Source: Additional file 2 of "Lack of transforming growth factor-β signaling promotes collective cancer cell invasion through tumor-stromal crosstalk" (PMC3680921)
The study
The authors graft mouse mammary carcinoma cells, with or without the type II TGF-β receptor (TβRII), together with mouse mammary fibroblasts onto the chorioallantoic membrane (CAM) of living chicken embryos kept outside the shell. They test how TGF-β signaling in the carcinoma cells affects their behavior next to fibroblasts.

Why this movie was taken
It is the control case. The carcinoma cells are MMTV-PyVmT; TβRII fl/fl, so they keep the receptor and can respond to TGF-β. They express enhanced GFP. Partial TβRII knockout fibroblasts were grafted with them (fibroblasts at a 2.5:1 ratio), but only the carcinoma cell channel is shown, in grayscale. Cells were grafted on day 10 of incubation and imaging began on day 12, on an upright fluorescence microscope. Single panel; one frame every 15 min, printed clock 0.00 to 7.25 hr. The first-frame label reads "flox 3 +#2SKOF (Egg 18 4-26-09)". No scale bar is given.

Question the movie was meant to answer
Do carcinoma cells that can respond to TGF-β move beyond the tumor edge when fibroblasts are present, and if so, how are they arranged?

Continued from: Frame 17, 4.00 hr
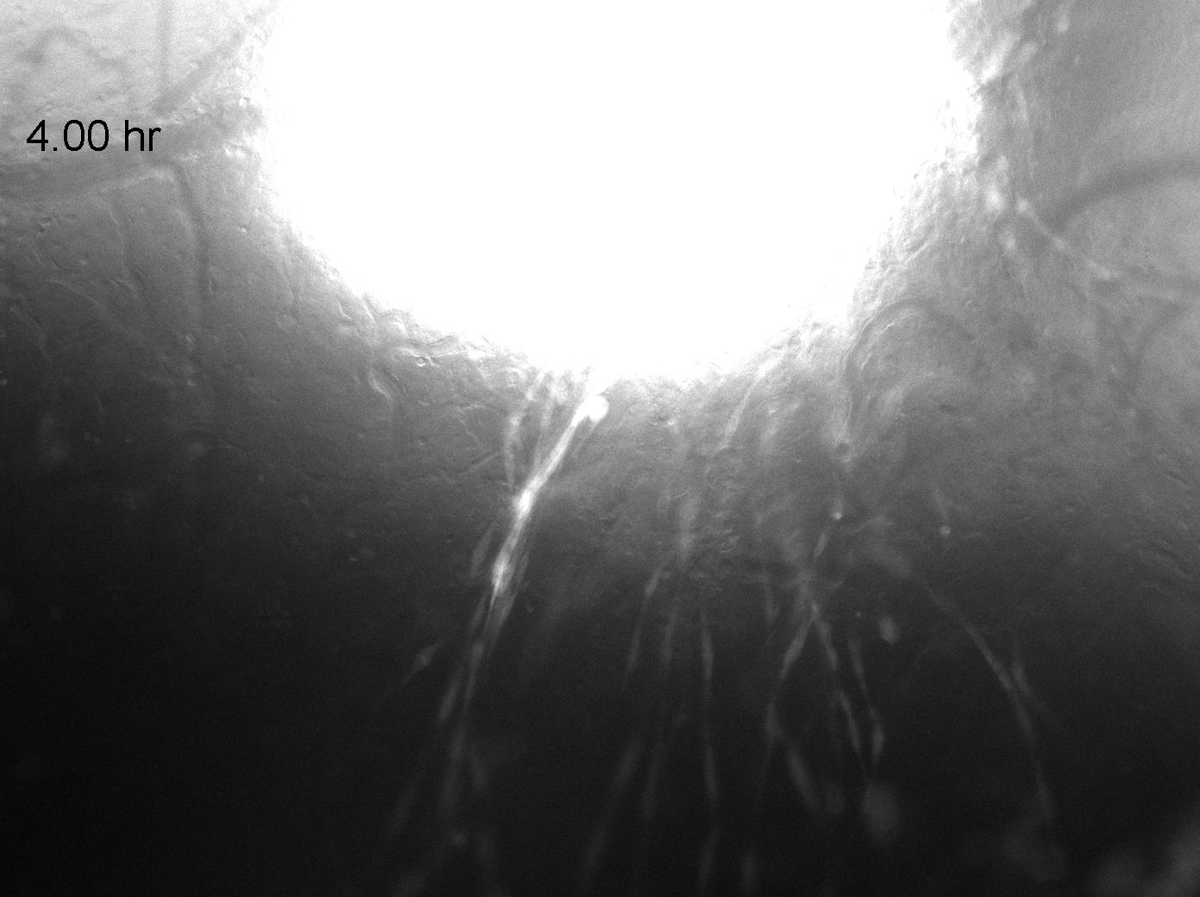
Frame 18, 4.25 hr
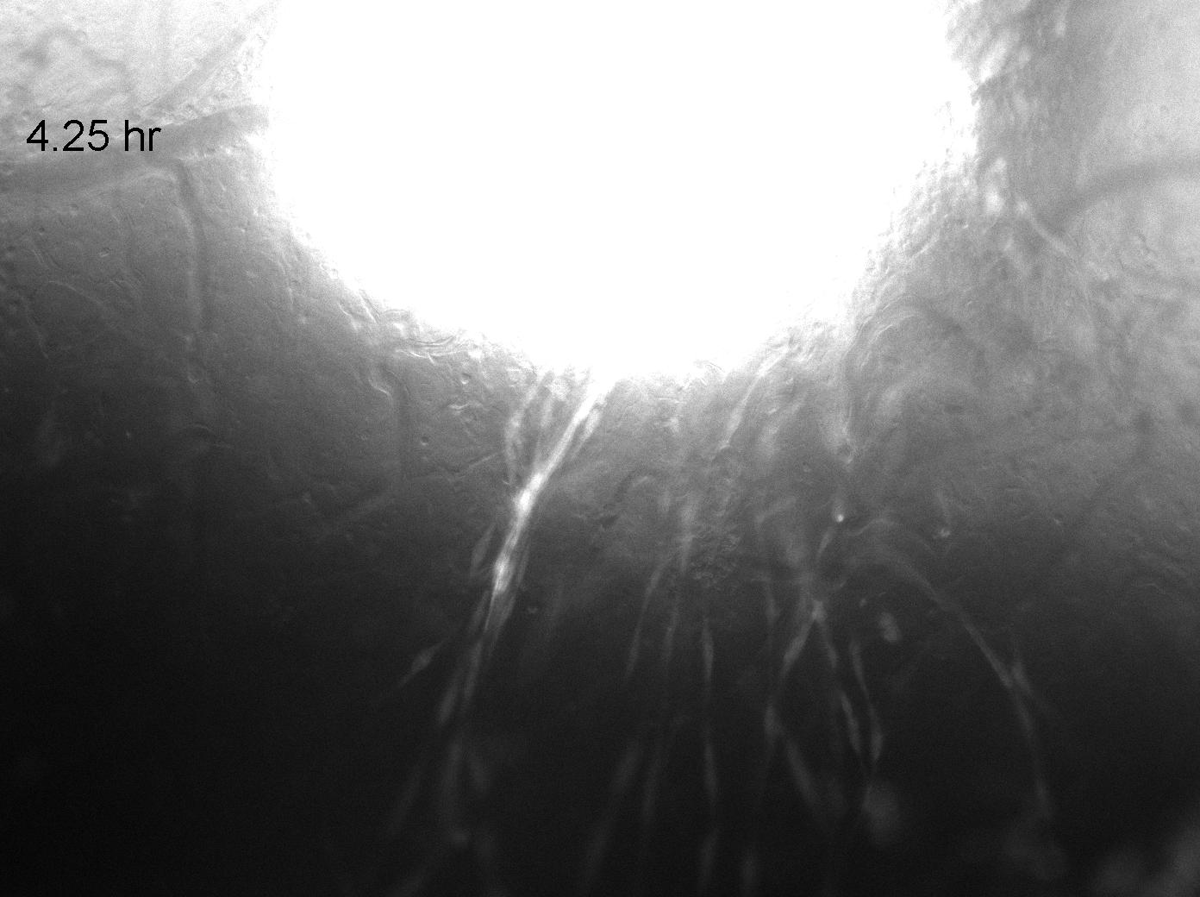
The rounded carcinoma cell at the cord's root has lost its compact shape within 15 minutes. The bright knob is replaced by a tapered body running along the cord, with a thinner process visible beside it. It may have re-elongated after a brief contraction, but the short rounded phase does not exclude division: other cells in these strands have rounded and become two-lobed between consecutive frames. A second daughter could lie beside the cord or back under the tumor's glare, so the two readings remain open.

In the branching strands, the cell that rounded at 4.00 hr is now two-lobed along its strand, which favors division there over contraction alone. A bright body also appears at the branch junction, probably another cell contracting or gathering where strands cross.

The cord's bright bodies again show no clear advance. The slender side cell's fine tip is visible once more, which still fits either probing or focus drift. Along the tumor's flank, a beaded strand near a large vessel becomes less distinct, but nearby CAM texture changes too, so depth or membrane flexing is a better explanation than cell withdrawal.

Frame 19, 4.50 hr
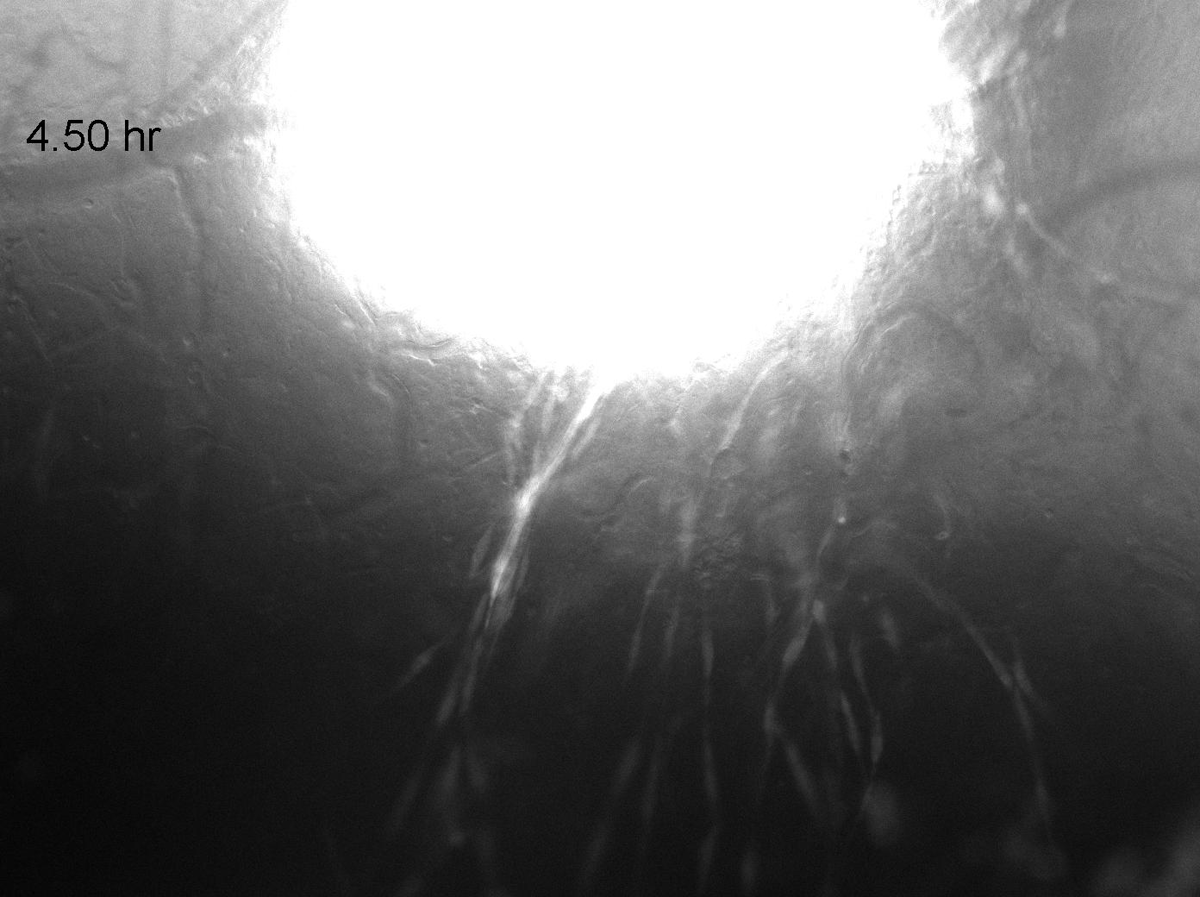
Cells in the outer part of the cord are moving outward along it while the cord's bright bodies stay in place. In one file, a cell body has shifted away from the tumor since 4.00 hr, and the cell ahead of it has also moved on, opening a gap between cells that were nearly continuous. The parallel file beside them hardly moves. Independent stepping of neighbours suggests streaming along a common track, though adhesion between them cannot be excluded.

The cell at the cord's root stays long and tapered. No pair of daughters is resolved, but glare hides part of the root, so division and brief contraction both remain possible.

The outer-branch cell that was two-lobed at 4.25 hr is now a longer, tapered body in the same place, as expected if daughters are respreading end to end. The body at the branch junction is more compact and brighter, so that cell is probably contracting too.

Along the tumor's flank, the beaded strand near the large vessel becomes distinct again as surrounding CAM texture changes, which supports depth or flexing over withdrawal. The beads are probably carcinoma cell bodies joined by thin processes, which would mean that strand-like invasion also occurs on this side.

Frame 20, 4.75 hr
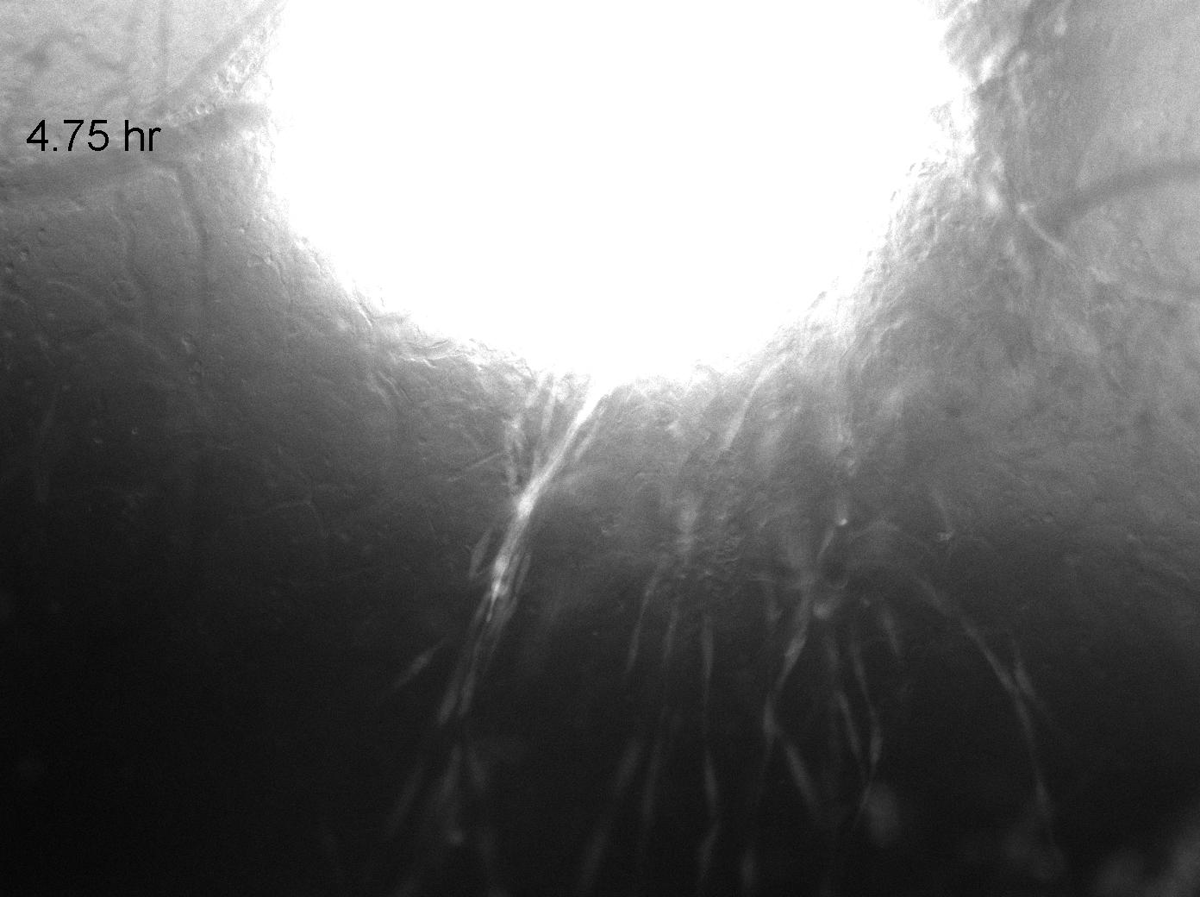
The strands stay anchored and keep their paths while cells in the outer cord settle farther from the tumor. The cell that slid along one file now lies beside its partner in the next file, and a clear gap separates the pair from the cells ahead. The cord's bright bodies near the root have not advanced, so movement is confined to some cells rather than shared by the whole cord.

Near the upper junction of the branching strands, the compact carcinoma cell becomes broader and blurred in nearly the same place. It may be spreading after contraction, but the blur also suggests a depth change. The root cell remains elongated with no daughters resolved, which does not settle whether it divided at 4.00 hr.

On the tumor's flank, an arched CAM fold fades and the nearby surface texture changes, probably as the living membrane flexes or shifts through focus. The beaded strand beside the large vessel persists, but its outer bead becomes a fainter, drawn-out streak. A cell could be elongating there; because the CAM around it changed at the same time, depth is at least as likely, and the bead seen at 4.50 hr cannot be taken as a newly advanced cell.

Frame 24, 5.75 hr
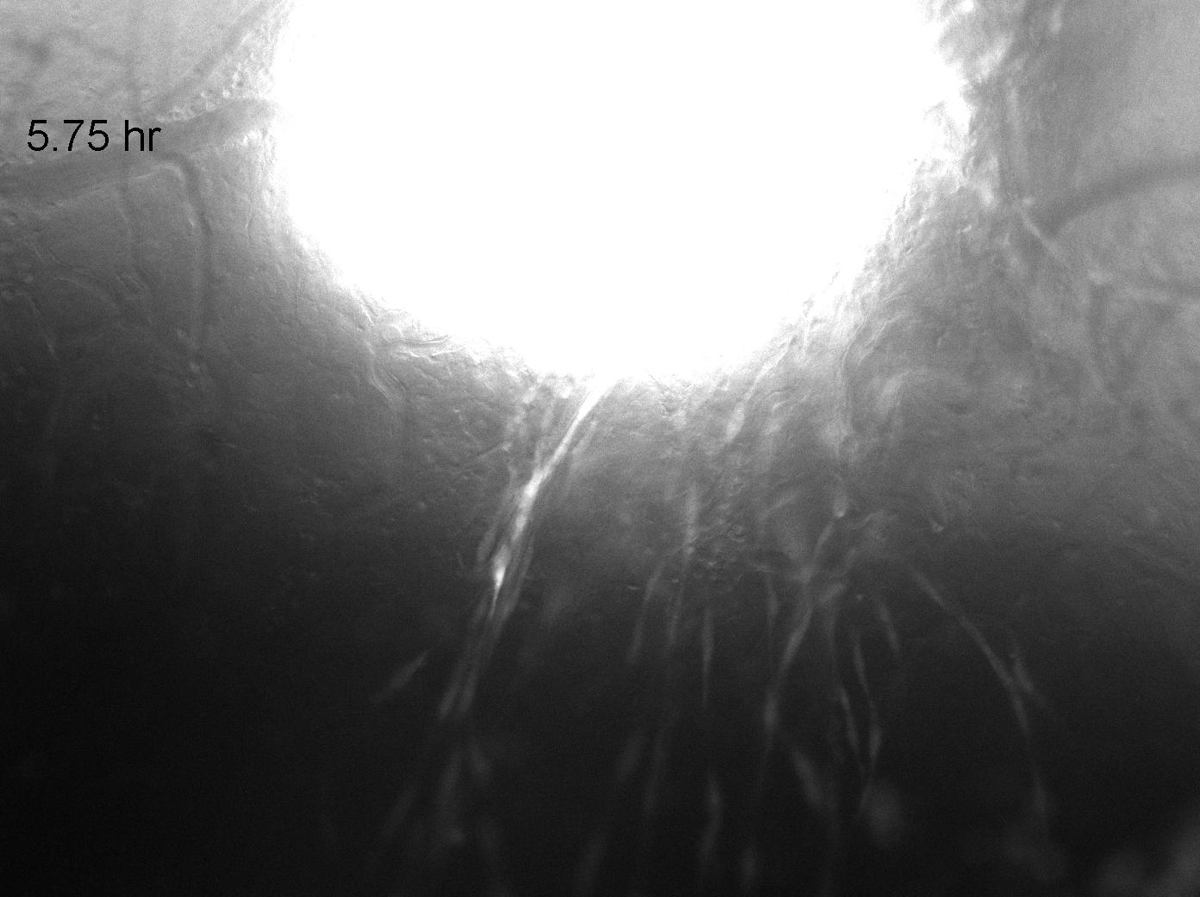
The slender carcinoma cell beside the cord continues its individual migration. Between 5.25 and 5.75 hr both ends slide outward along its long axis, by a quarter to half its length, while the adjacent cord stays put. Front and rear moving together suggests protrusion with rear release along a track rather than tip probing. Because this cell began as a process on the cord and has separated from it, the step extends a real exit from the strand.

Cells also appear to be dividing in the strands. In the cord, two rounded bodies lie end to end behind the tapered outer bright body at 5.00 hr; by 5.25 hr only one stays rounded, and it respreads by 5.50 hr. This could be division or transient contraction of overlapping cells. In the branches, the cell that rounded at 4.00 hr now shows two bodies in line by 5.25 hr, so division there is likely. Lower down, an elongated branch cell becomes a thick, bright oval at 5.25 hr and lengthens again by 5.75 hr.

The branching strands keep their layout, but links between some spindle cells fade as CAM vessels sharpen, so depth change explains this better than cells separating. The arched CAM folds beside the tumor reappear at 5.00 hr and persist, so their earlier fading was not lasting remodeling.

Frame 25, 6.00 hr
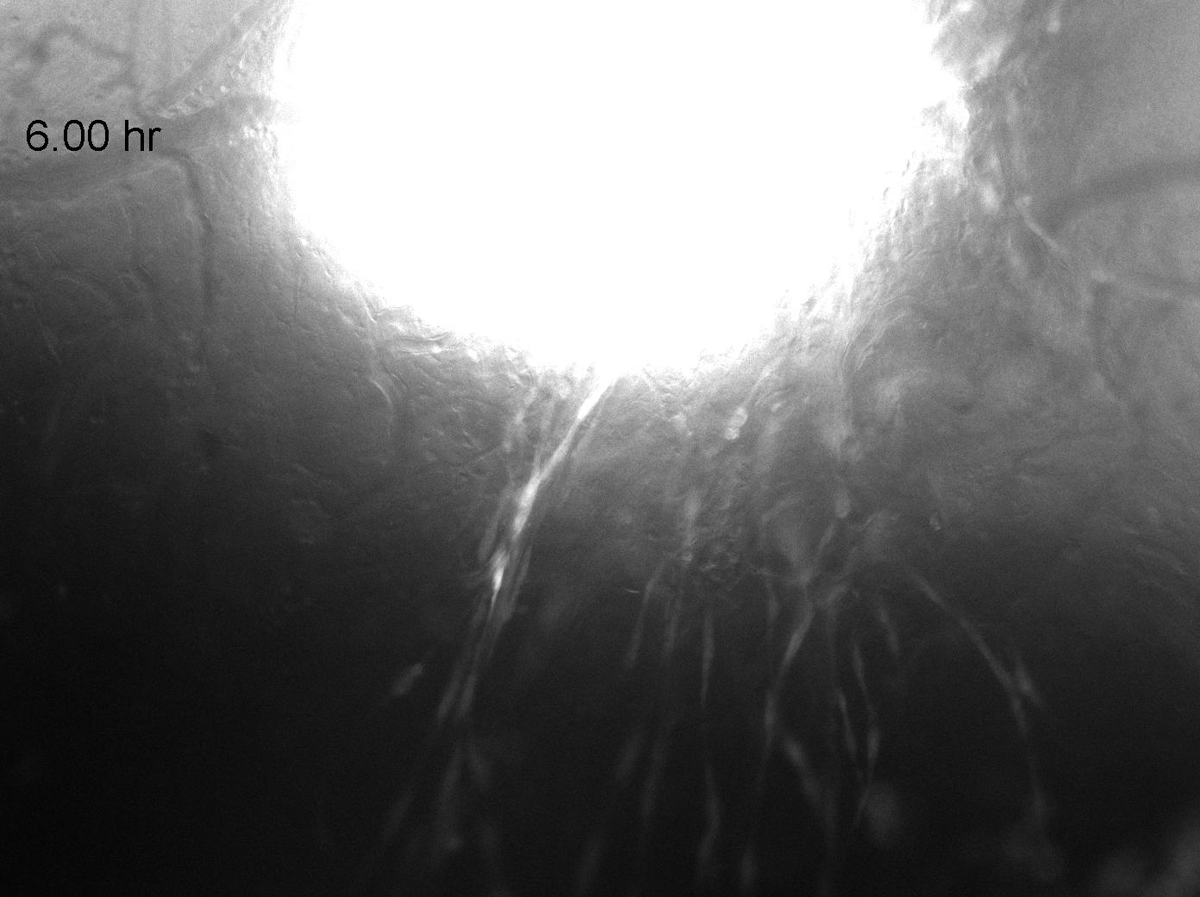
A carcinoma cell close to the tumor edge, between the cord and the branching strands, abruptly rounds up. The slender streak there at 5.75 hr is replaced at 6.00 hr by a short, bright body with two rounded lobes lying along the same axis. It may be dividing, since mitotic cells round and then separate into paired daughters; its outer part was already thickening at 5.75 hr, so rounding may have begun then. Contraction with a large bleb, or two neighbouring cells coming into focus, could look the same. Respreading of two separate cells would favor division.

The slender cell beside the cord becomes shorter, thicker and brighter but keeps the ground it gained by 5.75 hr: its center has not slipped back toward the cord. Having migrated out, it now contracts in place, perhaps rounding for division or pausing between steps.

In the lower branching strands, the cell that was a compact oval at 5.25 hr now shows two bodies in line, which supports division along the strand. The cord and branching strands keep their layout. The flank strand beside the large vessel sharpens while CAM vessels elsewhere change clarity, so depth explains that better than growth.

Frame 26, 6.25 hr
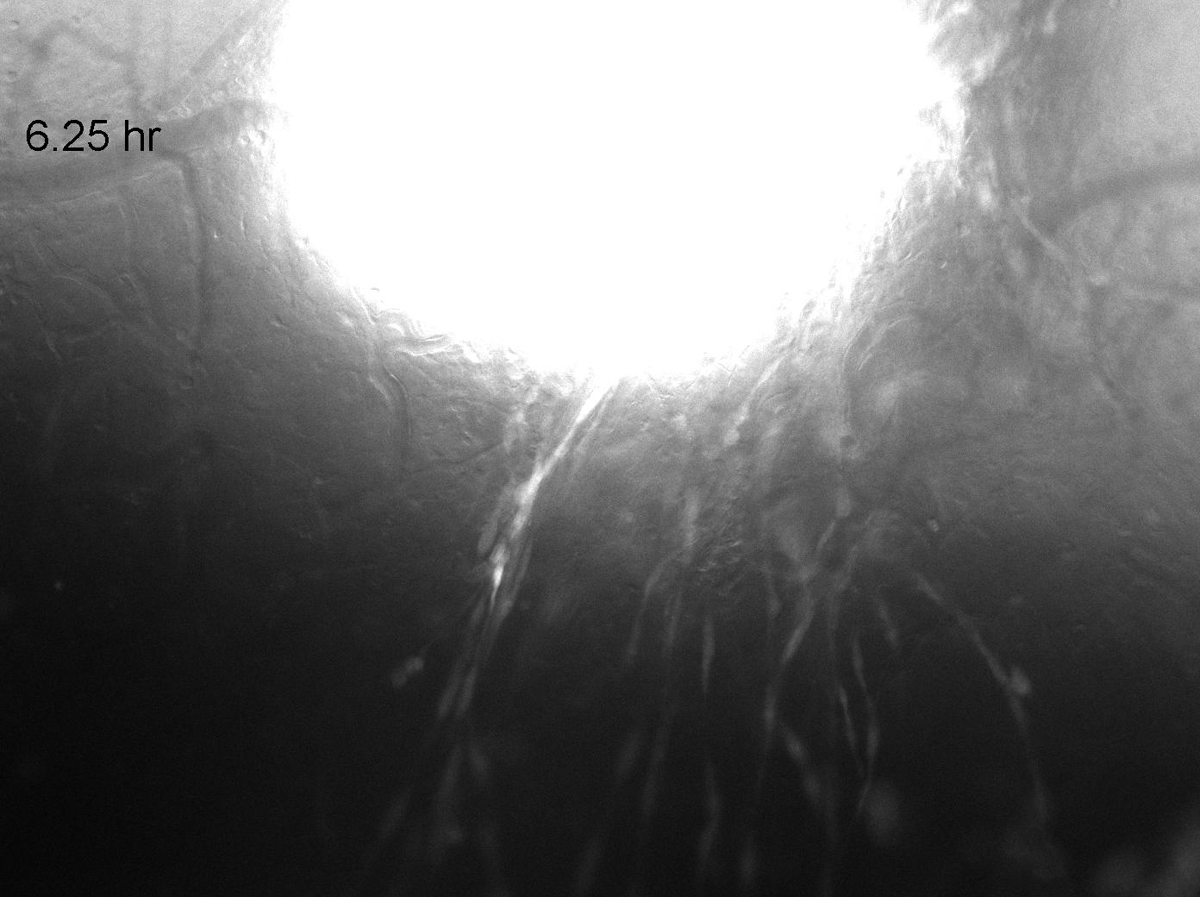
Several carcinoma cells appear to be dividing at once while the cord and strands hold their layout. The cell beside the cord, which had migrated out from it, is now two rounded lobes of similar size joined along its former axis. That form fits a cell pinching in two better than a cell withdrawing; blebbing or early death remains possible until the lobes either respread or fragment. It stays well clear of the cord, so its earlier outward movement is not reversed.

Near the tumor edge, the two-lobed body seen at 6.00 hr becomes a tapered inner part linked to a still-rounded outer lobe. The inner part is probably respreading first, so division remains likely; a single cell re-elongating behind a large bleb is the alternative.

On the outermost arching branch, a spindle-shaped cell gathers into a compact, brighter knob without leaving its strand. It has probably contracted or begun mitotic rounding. In the lower branches, the two bodies in line at 6.00 hr stay distinct, as separate daughters would. CAM vessels and folds sharpen too, so depth may exaggerate some changes, but it would not reshape neighbouring cells in different ways.

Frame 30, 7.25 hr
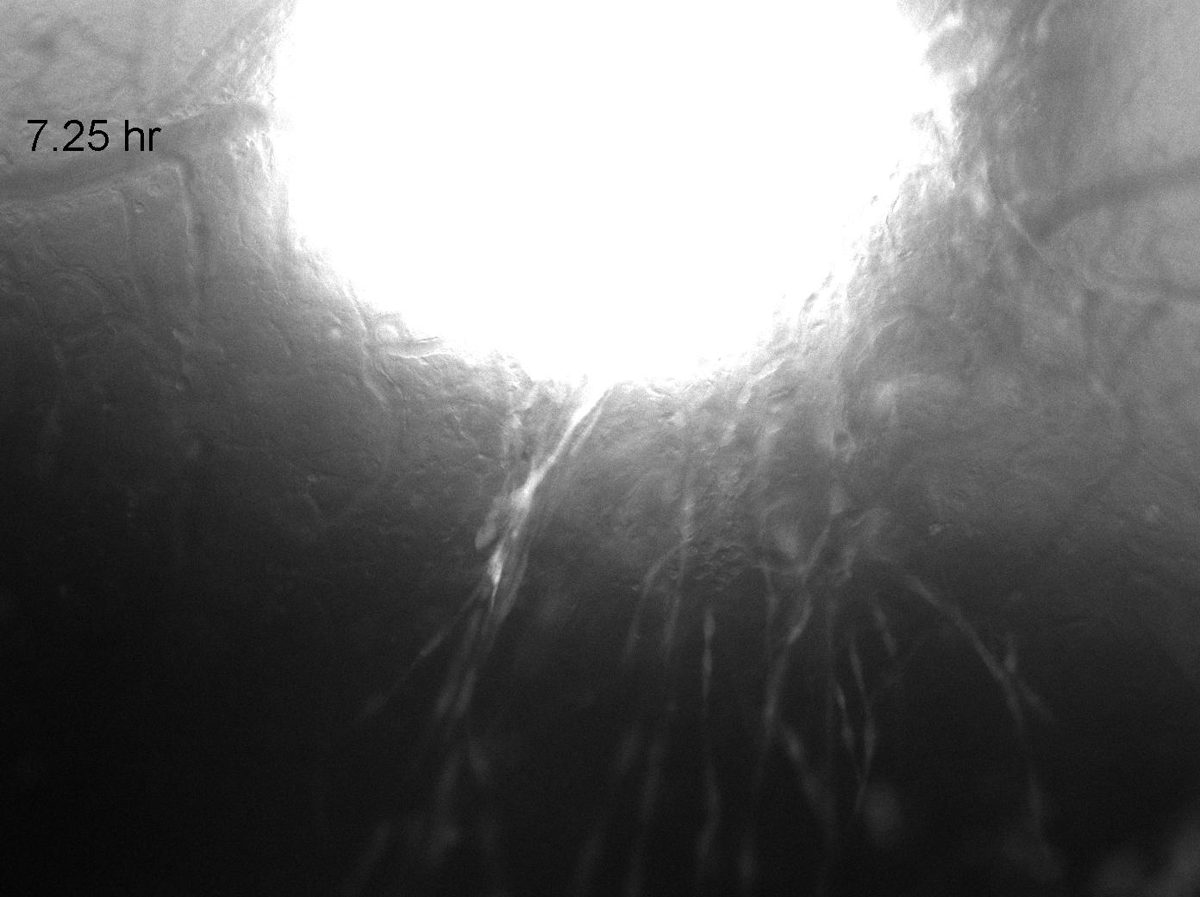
Carcinoma cells within the invasive strands are dividing, and their daughters respread along the tracks. On the outermost arching branch, the compact cell is two separate rounded bodies at 6.50 hr, which spread in opposite directions by 7.25 hr. The two lobes of the cell beside the cord likewise separate at 6.50 hr; one daughter then moves back toward the cord while the other reaches away, so the death I raised at 6.25 hr is unlikely. In a strand between the cord and the branches, a slender cell becomes a bright rod at 6.50 hr, two-lobed at 6.75 hr and two linked bodies by 7.00 hr. The pair near the tumor edge is separated by a gap at 7.25 hr. A cell beside the cord's bright body also rounds at 6.50 hr and looks two-lobed at 6.75 hr, without a clear outcome. No nuclear marker confirms these divisions, but paired bodies and respreading make contraction alone a poor explanation for most of them.

The strands hold their paths to the end, but not every cell stays put: ahead of the rod-shaped cell, its outer neighbour lies roughly two body lengths farther out than at 1.25 hr. Receptor-competent carcinoma cells thus occupy thin multicellular files beyond the tumor, through which some move individually; this control alone cannot show that TGF-β causes the arrangement.

